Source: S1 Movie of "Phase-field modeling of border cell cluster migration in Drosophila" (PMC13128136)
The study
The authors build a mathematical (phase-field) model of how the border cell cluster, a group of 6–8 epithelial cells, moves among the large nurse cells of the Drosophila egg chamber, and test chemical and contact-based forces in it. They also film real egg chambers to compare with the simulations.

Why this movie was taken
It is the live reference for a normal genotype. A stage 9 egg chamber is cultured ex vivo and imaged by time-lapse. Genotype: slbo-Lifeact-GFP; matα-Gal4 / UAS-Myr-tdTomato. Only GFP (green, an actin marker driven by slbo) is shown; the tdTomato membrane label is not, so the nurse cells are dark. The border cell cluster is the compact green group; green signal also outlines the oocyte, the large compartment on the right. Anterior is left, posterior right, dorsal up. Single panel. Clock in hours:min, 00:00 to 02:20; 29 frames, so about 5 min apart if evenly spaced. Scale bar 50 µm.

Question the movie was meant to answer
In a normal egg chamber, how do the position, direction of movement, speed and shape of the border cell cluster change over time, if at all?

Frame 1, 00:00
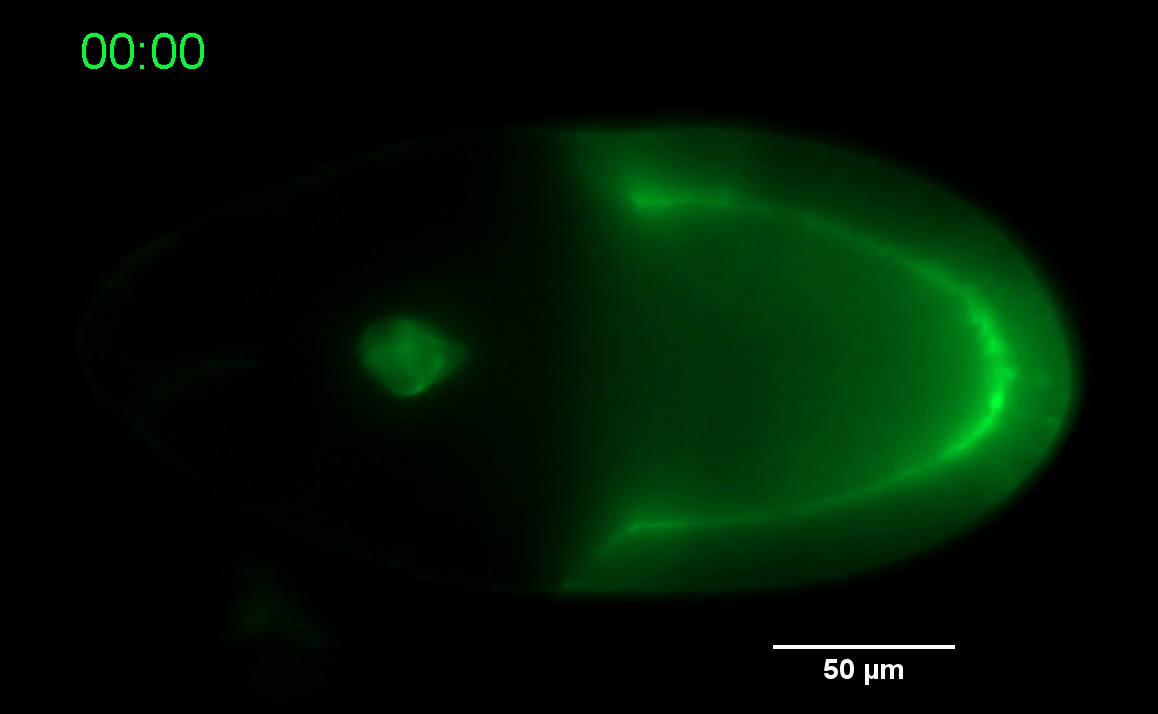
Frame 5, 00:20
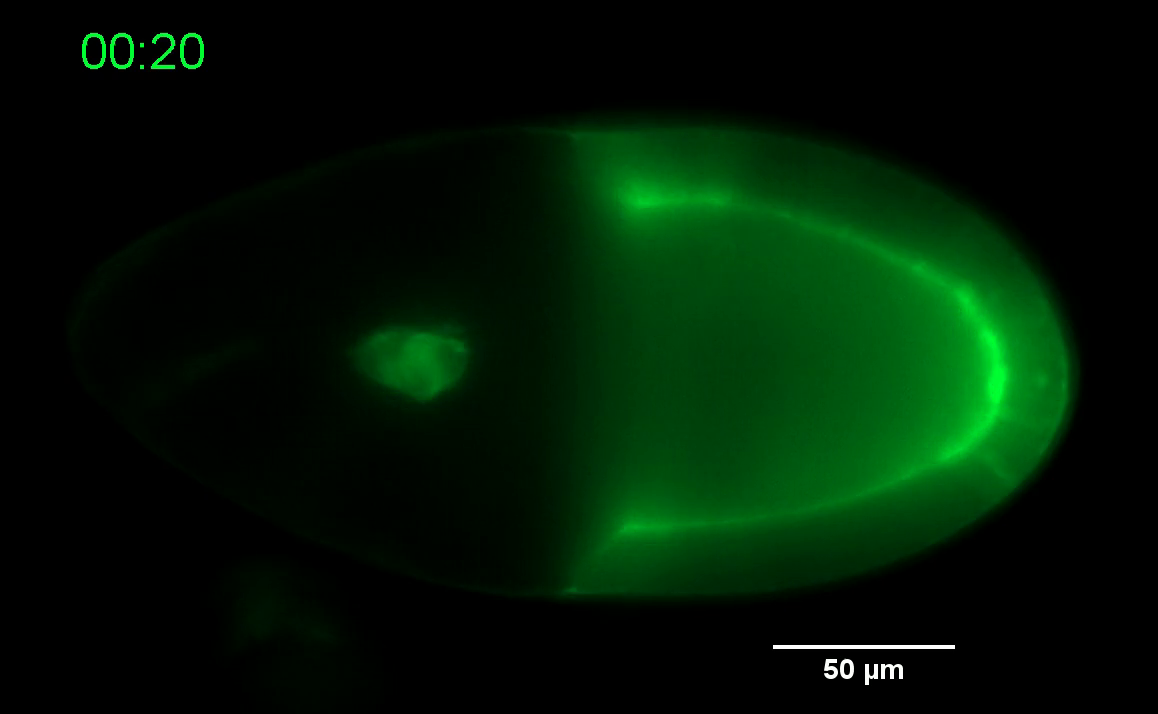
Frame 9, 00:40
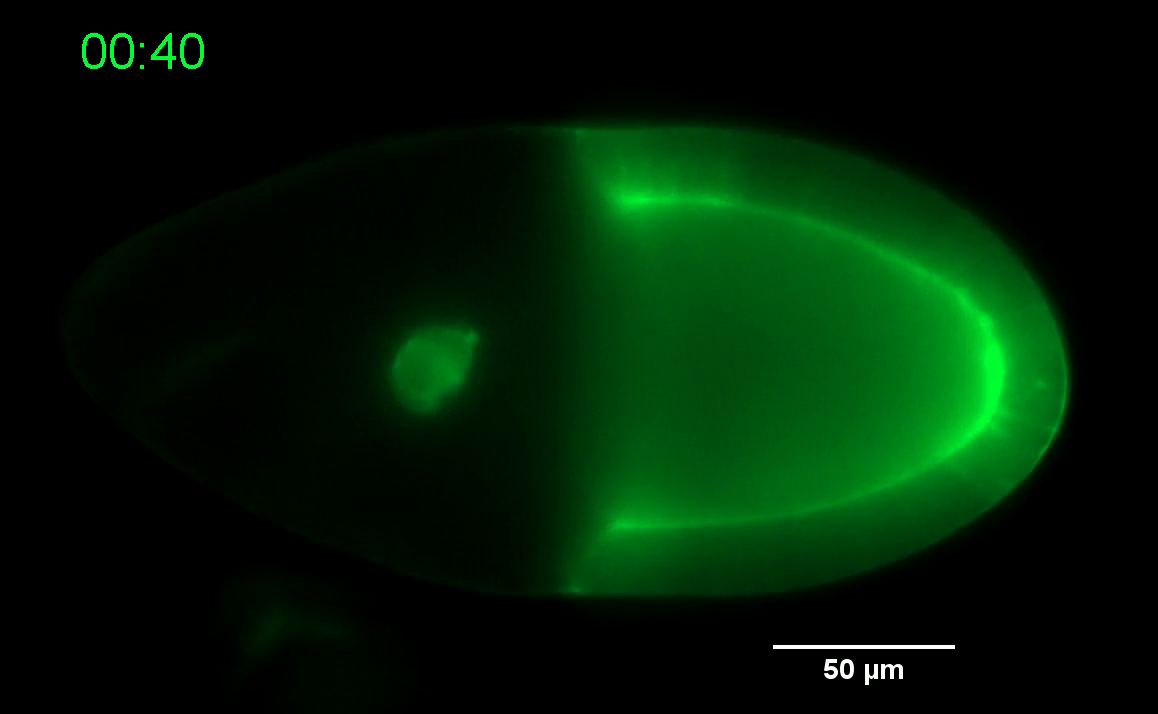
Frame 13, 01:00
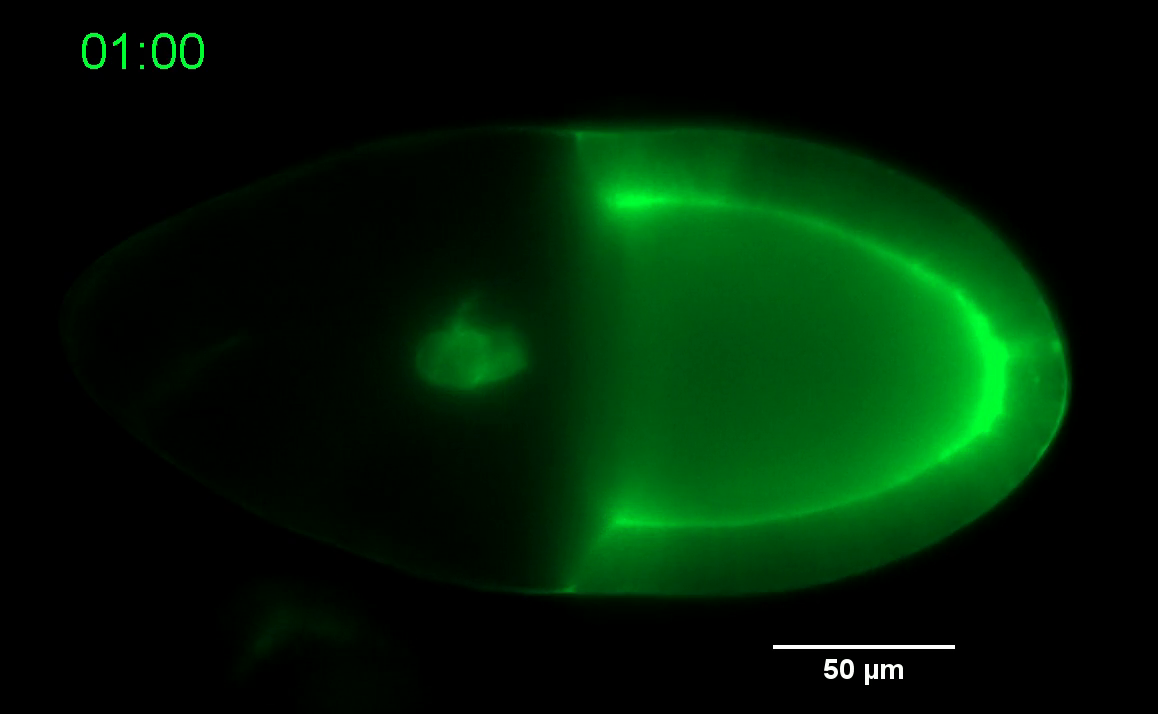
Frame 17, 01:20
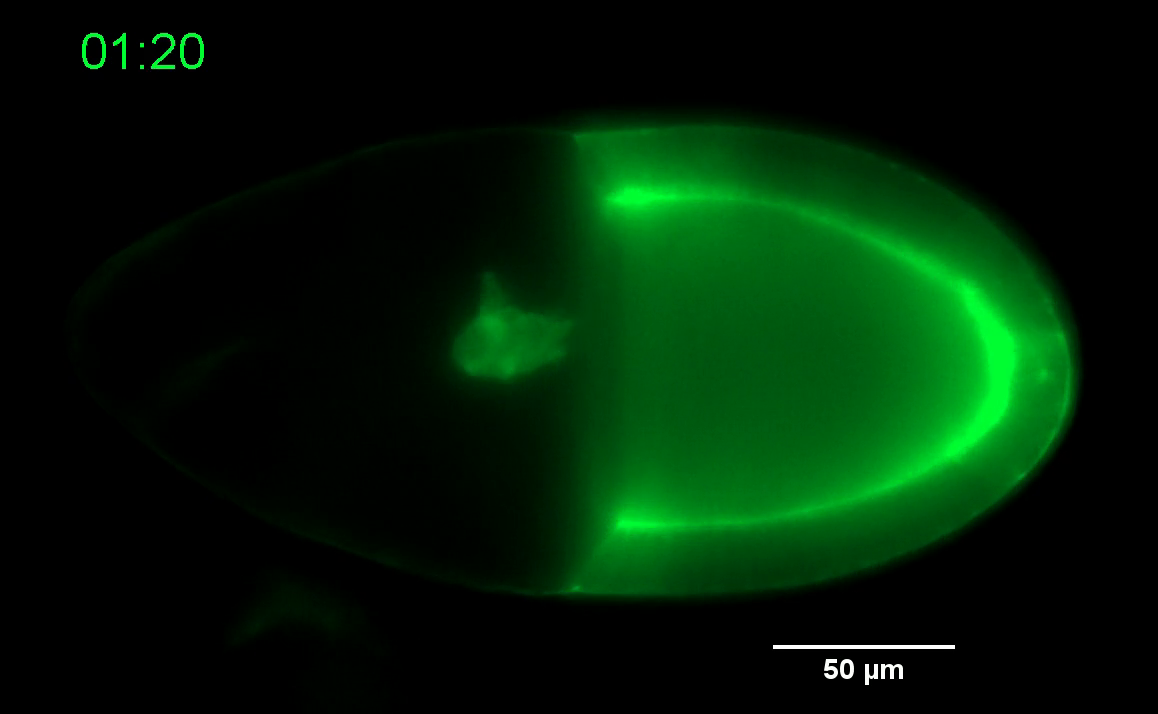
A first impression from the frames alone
The apical actin ends of the follicle epithelium advance anteriorly, more dorsally than ventrally, as the border cells arrive. Seen: the apical band thickens and its anterior ends become bright wedges, shifting about 10 µm anteriorly dorsally and 6 µm ventrally by the notes' measurements, while the outer epithelial edge moves little. Established: centripetal follicle cells later move inward at this boundary. Inference: apical lengthening before centripetal migration may already be under way and be stronger on the dorsal side toward which the cluster turns. Rising slbo reporter, saturation and haze could widen the band instead.

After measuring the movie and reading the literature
Apparent forward creep of actin is mostly brightening
In one filmed egg chamber, most of the apparent 10-12 µm forward movement of bright follicle cell ends is rising, saturating signal; about 3 µm dorsally and 1 µm or less ventrally survives brightness matching, and the dorsal excess follows a shift of the whole front of the layer, not a lead by the apical ends.

The tests that would settle this cannot be run here: there is one live chamber, no membrane label, and the apical corners are saturated for the second half.

At stage 9 the columnar follicle cells cover the oocyte and end in a slanted front face, apical end posterior. The first reader saw the bright apical ends move forward, more dorsally, as the border cells arrive, and suggested an early start of centripetal migration.

The bright ends do shift: 12.1 µm dorsally and 9.9 µm ventrally with a fixed threshold. But peaks reach the 8-bit ceiling by about frame 11 dorsally and 16-19 ventrally. When early frames are multiplied and clipped to match the late brightness, the fixed-threshold shift falls to 1.7 and -0.8 µm, and the half-peak shift from 7.4 and 2.5 to 3.3 and 1.2 µm. The steepest gradient falls less, to 6.0 and 3.9 µm. So most of the fixed-threshold movement is brightness, but a dorsal excess of 2-3.5 µm survives (9 of 9 frame pairs positive dorsally; not independent, one chamber).

That excess does not show the apical ends leading. The basal level of the same face moves 2.8 µm anteriorly on the dorsal side and 3.1 µm posteriorly on the ventral side, while the chamber widens by about 9 µm and its outer outline tilts. Relative to its own base, the apical end gains 2.9 µm dorsally and 4.0 ventrally. Dorsal layer height is unchanged; ventral height gains 2.7 µm at one position. The cause of the whole-face shift is untested, and the steady inner arch argues against pure rotation.

Some measurements suggest a small real change: about 2 µm of advance on both sides before saturation. Others oppose it: dorsal lean falls only 0.5 µm in that period, the 75% depth does not straighten consistently, and blur alone gives 1-3 µm. Background and ventral edge also reset together at 3 of 3 thirty-minute steps, probably refocusing.

Timing does not tie the shift to the border cells: the early part precedes arrival and little happens in frames 10-20, although a later part overlaps docking.

Fig 9 of the source shows stills resembling this movie, with the band brighter at the end, without comment; Fig 1 and S1 Text report only the cluster. Parsons and colleagues already describe apical extension and the slanted interface turning vertical, with normal centripetal migration when border cells are misplaced. Nothing new is shown here. A faint dorsal beak in frames 23-29 keeps early extension possible, at 8%.

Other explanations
1. Early dorsal apical extension of leading centripetal cells (Milestone I): about 10%. For: brightness-matched dorsal excess, 2.9 µm from frames 8-10 to 27-29 in 9 of 9 pairs while V is -0.6; small beak on the dorsal wedge in frames 23-29 (by eye). Against: published extension is about 10 µm beyond posterior neighbours; dorsal height unchanged; the dorsal apical end gains less on its own base than the ventral (2.9 v 4.0); region clipped.
2. Brightness, focus and whole-chamber movement only, with no change of epithelial shape: about 45%, a version of the best explanation without (d). For: checks. Against: early unsaturated advance of about 2 µm on both sides.
3. Border cell arrival triggers the advance: under 5%. Against: 2 µm of advance occurs by frames 8-10, with the cluster front still about 27 µm from the oocyte face at frame 9; frames 10-20 show little (1.2 D, -0.7 V) while the cluster travels. For: a second raw advance in frames 20-29 (3.3 D, 1.8 V) overlaps docking. One chamber cannot test cause.
4. Oocyte expansion carrying both corners: possible contributor. Anterior face half-level moves 591 to 576 px by frame 9, then stays within 574-581, matching the early advance; haze makes this edge uncertain.

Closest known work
PMC10112906 (Parsons et al., Development 2023; opened) is nearest. Same: leading columnar cells extend apically (Milestone I, 10 µm, n=7); the slanted interface with nurse cells arises in stage 9 and turns nearly vertical (Milestone IV), attributed to germ cell volume and shape; dorsal following cells move more; centripetal cells migrate normally in samples with misplaced border cells. Differs: stage 10B, membrane label, 33 chambers. Left as new here: nothing shown; at most a 2-4 µm earlier change in 1 chamber.
PMC7703951 (passages opened): germline pressure shapes the epithelium in stage 9; does not measure this corner.
PMC13128136 (source; opened).
PMC9519887 and PMC7589894: search results only, not opened.

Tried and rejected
Wide-row profile maximum: dorsal trace ran into the cluster late. Phase-correlation registration failed on a library argument; replaced by rim and edge measurements. Basal corner not computed; replaced by depth profiles, with the noisy 12% level dropped. First run of the brightness-matched test gave no output; rerun on crops. Cluster segmentation is cut at x=589 from frame 19, so late cluster values are unused. My earlier reading that no dorsal excess remains was withdrawn after a check: a small one remains in image coordinates. Rigid rotation as sole cause rejected.

